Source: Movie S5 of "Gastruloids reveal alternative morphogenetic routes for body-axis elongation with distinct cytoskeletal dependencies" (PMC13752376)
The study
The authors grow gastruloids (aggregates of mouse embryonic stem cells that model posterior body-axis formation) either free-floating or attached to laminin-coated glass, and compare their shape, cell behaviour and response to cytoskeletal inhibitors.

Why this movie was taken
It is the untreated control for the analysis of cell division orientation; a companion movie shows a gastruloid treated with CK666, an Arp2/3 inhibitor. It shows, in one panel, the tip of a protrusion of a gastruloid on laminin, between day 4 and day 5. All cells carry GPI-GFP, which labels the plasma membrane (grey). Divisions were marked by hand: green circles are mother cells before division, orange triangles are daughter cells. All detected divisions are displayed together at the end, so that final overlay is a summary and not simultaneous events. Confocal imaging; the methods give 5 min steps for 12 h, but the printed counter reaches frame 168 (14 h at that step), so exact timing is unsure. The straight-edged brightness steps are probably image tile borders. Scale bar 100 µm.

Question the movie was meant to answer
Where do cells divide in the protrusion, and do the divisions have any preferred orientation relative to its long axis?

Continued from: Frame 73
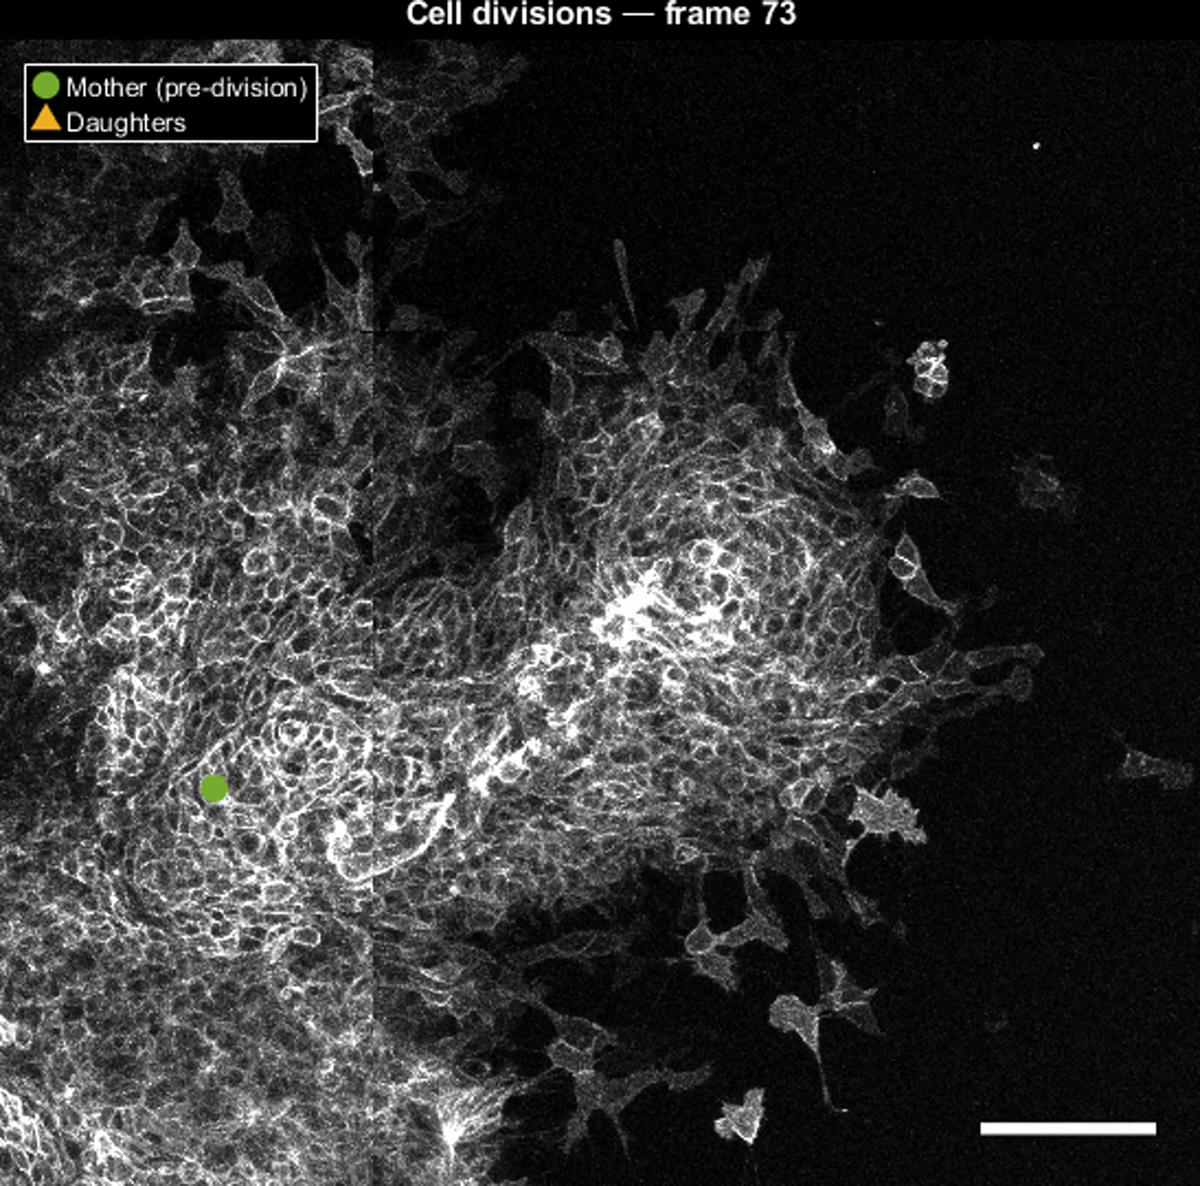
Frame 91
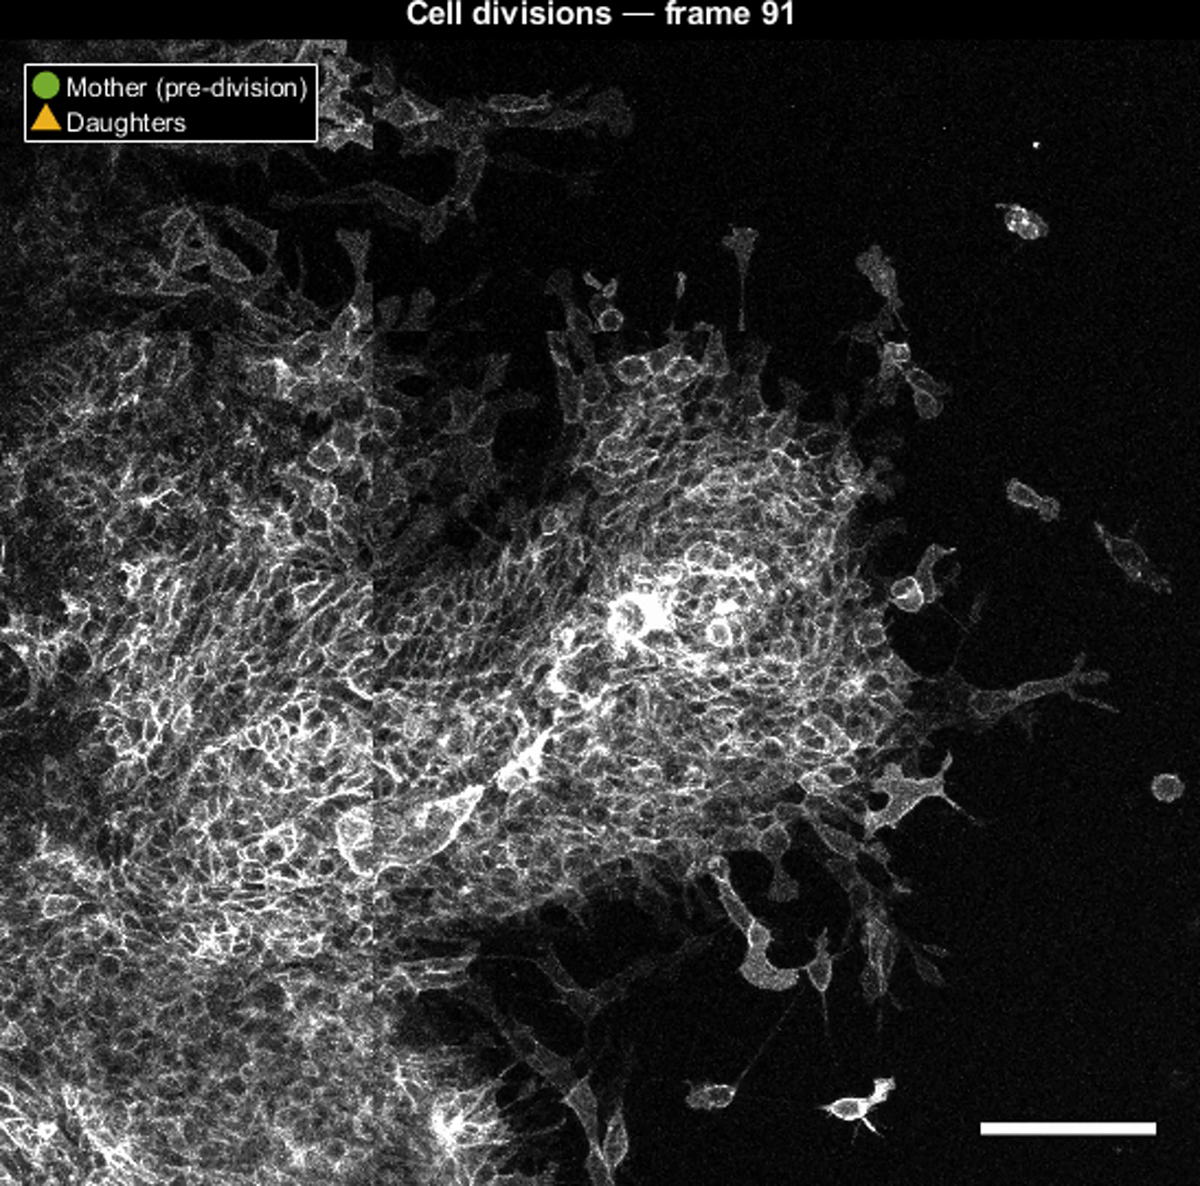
The protrusion keeps its internal interface while a burst of divisions adds cells around it without settling on one direction. Eleven daughter pairs appear in this interval. Three come from mothers marked in turn among the bright cells of the dome: one lies steeply across the long axis, the next two within about 20° of it. A lower-flank pair lies near 25°. In the upper neck one pair lies almost along the axis and another at about 65°. The five in the main mass range from almost parallel to about 75°.

The membrane-rich fan in the dome condenses into a compact focus with a dark centre about 10 µm wide. It could be a small lumen or rosette on the same apical interface, or simply one bright, rounded cell. The curved contour behind it persists, with two edges now enclosing a paler strip, which favours a real structure over a passing tilt.

The packed front advances little, while a leading process reaches about 40 µm further over the laminin. The flank cell keeps switching polarity. Far ahead, a spread cell rounds up and then shifts while still round, so it may have lost adhesion rather than entered mitosis.

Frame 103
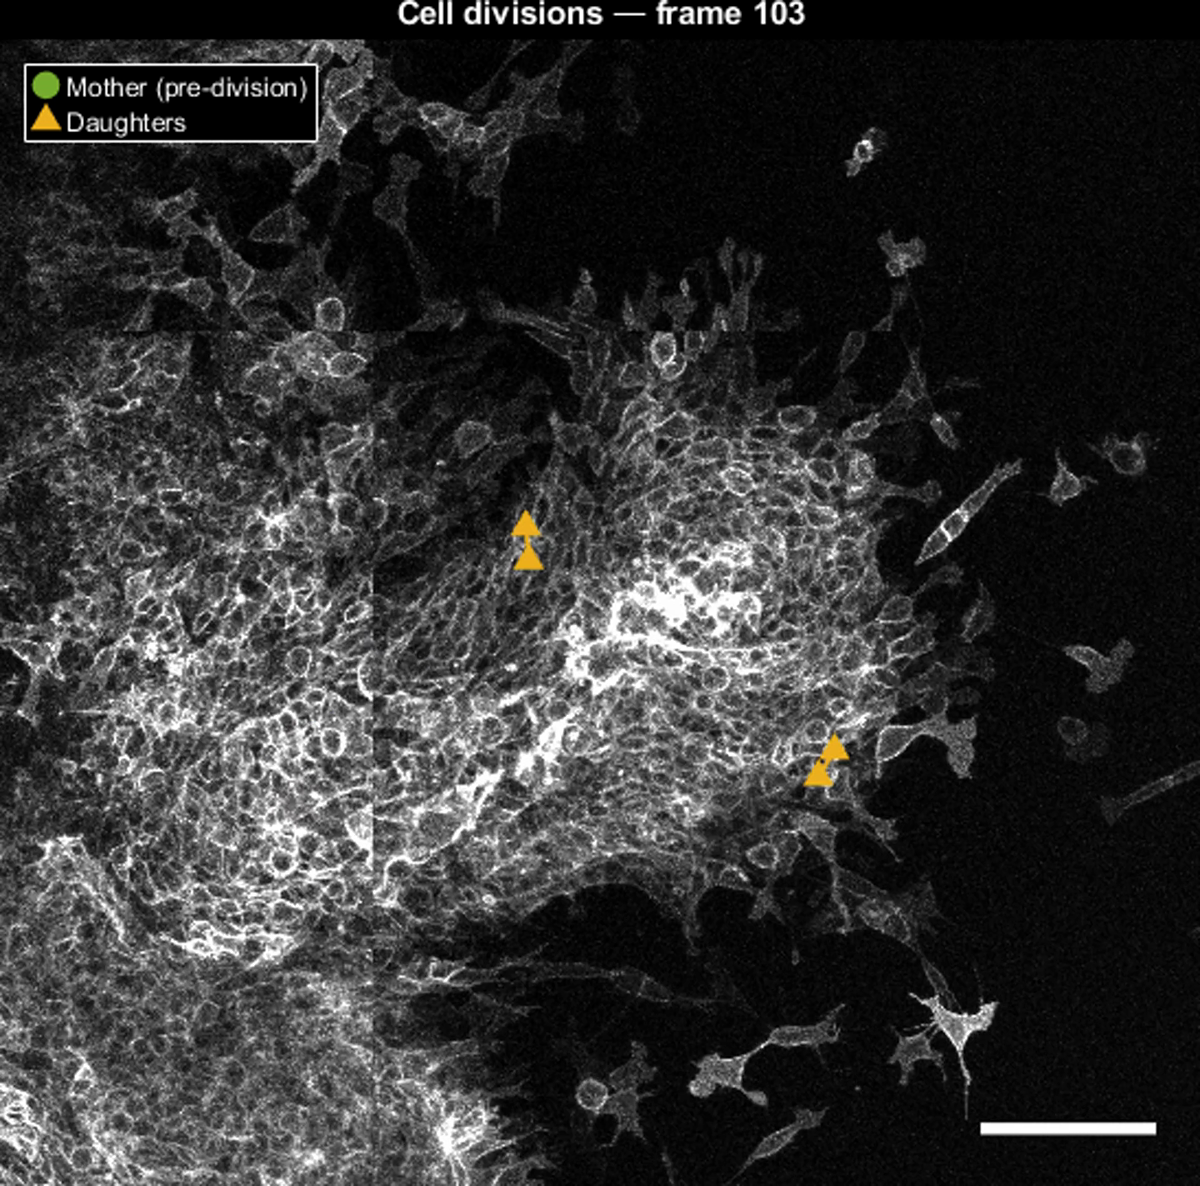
The protrusion releases cells from its edge while its divisions still give no single direction. Beside the notch in the upper neck, one pair of daughters separates at about 70° to the long axis. Another, at the lower corner of the tip, lies at about 30°. Two mothers in the main mass have given pairs within about 30°, one almost parallel to the axis.

The leading process at the tip holds its reach, then its cell appears to come free with a thin trailing strand. Below the flank, another cell stretches away, releases its rear and crawls off. A multipolar cell moves outward but reattaches to the tip, so contact is reversible. Integrin turnover and weak cell-cell adhesion could allow this. Beside the dome, the spindle-shaped chain of joined cells, with its bright cross-walls, stretches out over the laminin without separating.

The dome's bright focus keeps its dark centre for most of the interval, too long for ordinary mitosis if frames are 5 min apart, then appears as an irregular cluster. The curved contour also weakens, so a stable lumen is less secure; remodelling or a focal shift could explain both.

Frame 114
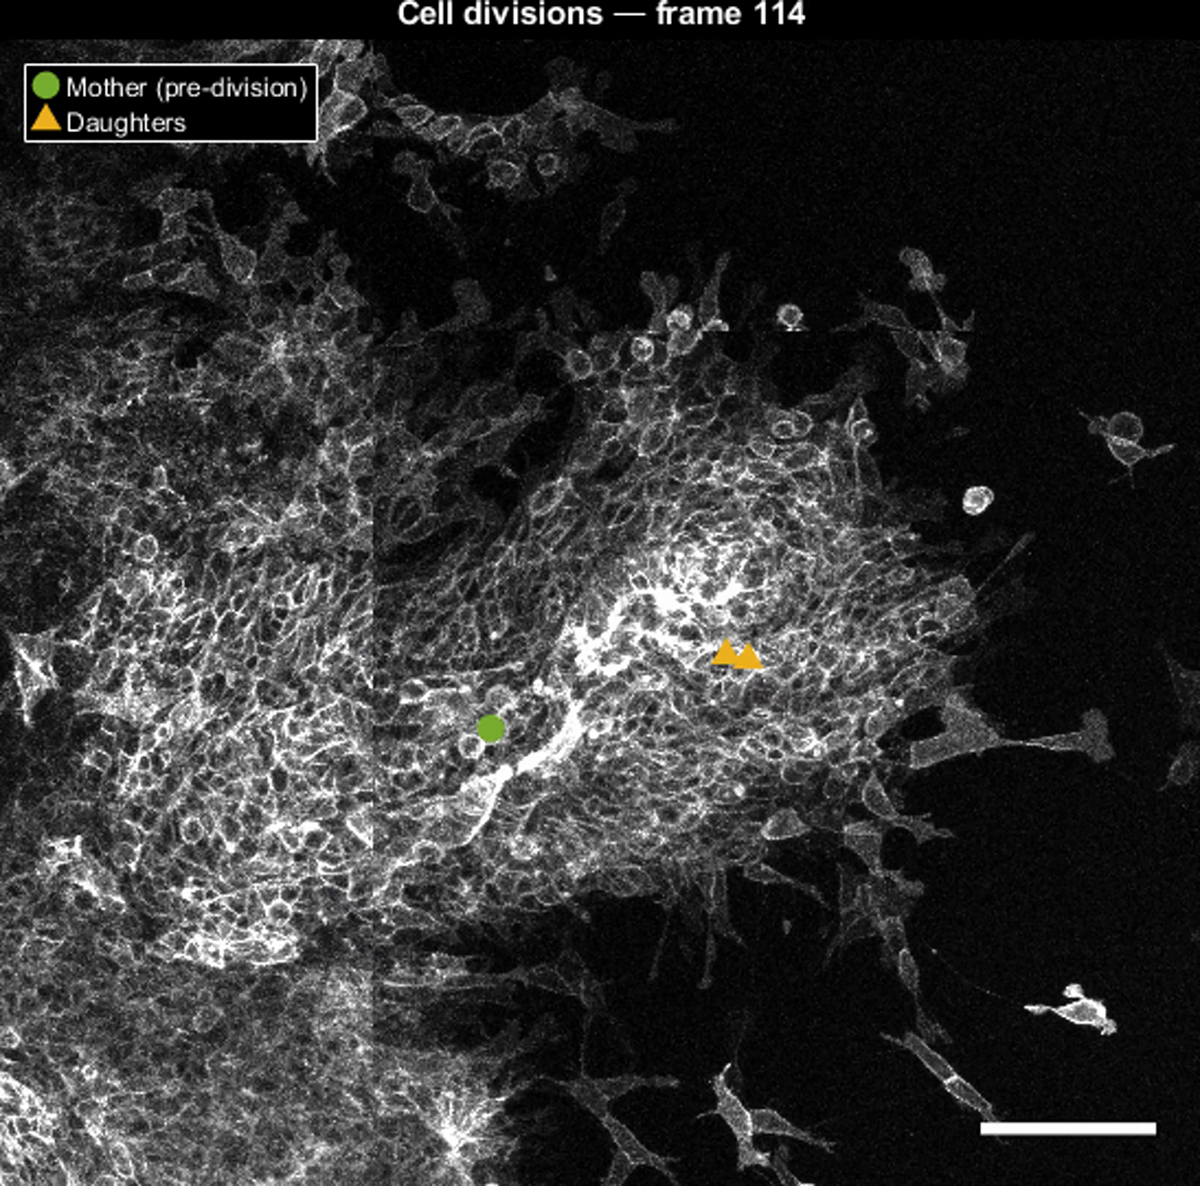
The protrusion's front now spreads ahead of its core, while divisions still vary in direction. Cells at the leading side elongate outward and the packed edge gains roughly 30 µm, yet the membrane-rich focus behind it moves only about 4 µm, which suggests traction by the front cells. One broad edge cell extends a process that reaches a spread cell beyond it, and the lower corner trails a loose chain of cells.

Beside the dome's focus, a cell stays round for several frames, is marked as a mother, then yields daughters about 13 µm apart at roughly 40° to the long axis. Another pair, in the main mass, is also oblique, and a new mother lies beside the midline in the neck.

That midline sharpens into a nearly continuous line from neck to dome, so a persistent apical interface looks more likely again, though focus still matters.

Ahead of the tip, the spindle-shaped chain of joined cells collapses within a couple of frames. Part of it seems to slip away outward, and the rest stays as one bright round body in which an internal line begins to show. Because cross-walls were present before it rounded, this boundary could be an old cell contact reappearing; an unmarked division or early death is also possible.

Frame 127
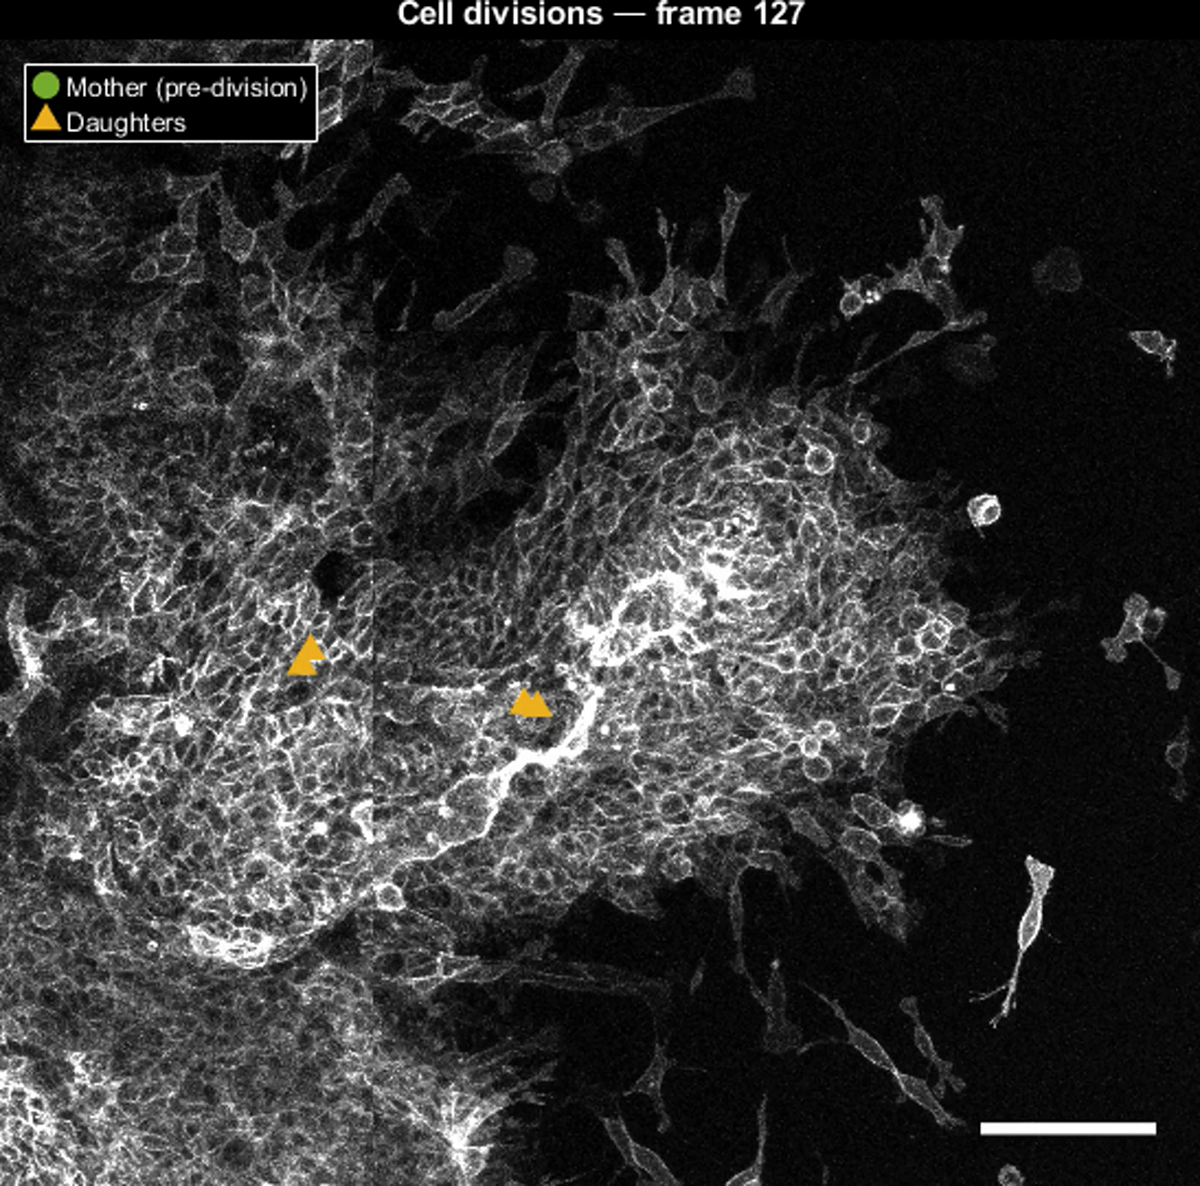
Cells keep dividing on both sides of the internal interface, several of them close to it. Nine daughter pairs appear. In the neck beside the interface, three lie 20-40° from the long axis but a fourth, farther back, lies almost straight across it, and a lower-flank pair is near 45°. In the dome one pair lies close to the axis and one on the upper flank near 55°; two in the main mass are oblique to steep. Some polarised epithelia round up for mitosis at the apical surface, so divisions here would suit an apical midline, but the sample is small.

The interface now continues as thin contours into the main mass. More round outlines nearby suggest a focal shift could contribute. Behind the notch, a gap opens between cells and persists.

At the front, the edge cell's link to its outer neighbour thins and breaks. It re-protrudes and stretches free of the tissue, then within one frame collapses into a cluster of blebs and a bright, compact body, which looks like apoptosis rather than mitosis. The escaped cell below becomes a spindle. The round body ahead of the tip stays round but now shows a clear internal partition.

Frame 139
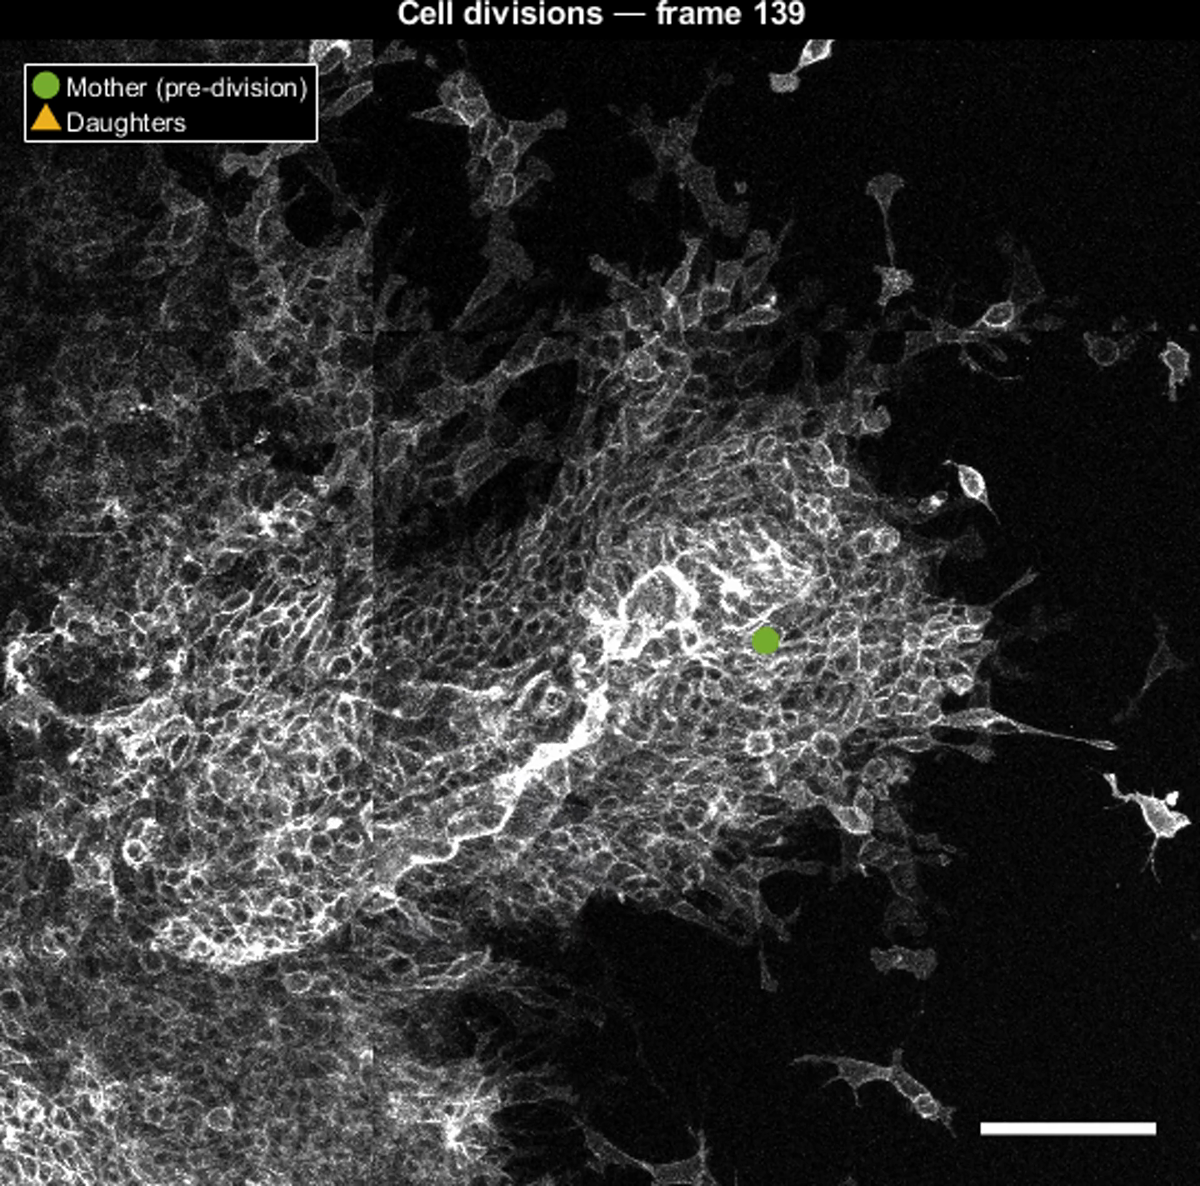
Divisions become frequent in the protrusion and lean toward its long axis, while the core creeps forward only about 5 µm. Of nine new pairs in the dome and neck, six lie within 30° of the axis, five of them within 10°. Two are at 35-50°, and one on the neck's lower flank is almost straight across. Two pairs in the main mass are oblique. This is the first interval in which alignment outweighs scatter, though it is still a small sample.

The dome's membrane-rich loop, 40-50 µm across, holds its shape, which favours a stable structure.

Ahead of the tip, the escaped spindle cell turns back with a broad leading edge and meets another elongated cell. Both then part: one crawls away, while the other appears to rejoin the tip, its trailing process still stretched outward. This resembles contact inhibition of locomotion; in neural crest, N-cadherin contact locally suppresses Rac1 and protrusion (PMC2913244).

The partitioned round body now lengthens and extends processes, so it is alive; its inner partition is no longer obvious. By contrast, the blebbed, compact cell becomes speckled and fades, supporting death. The gap behind the notch has closed.

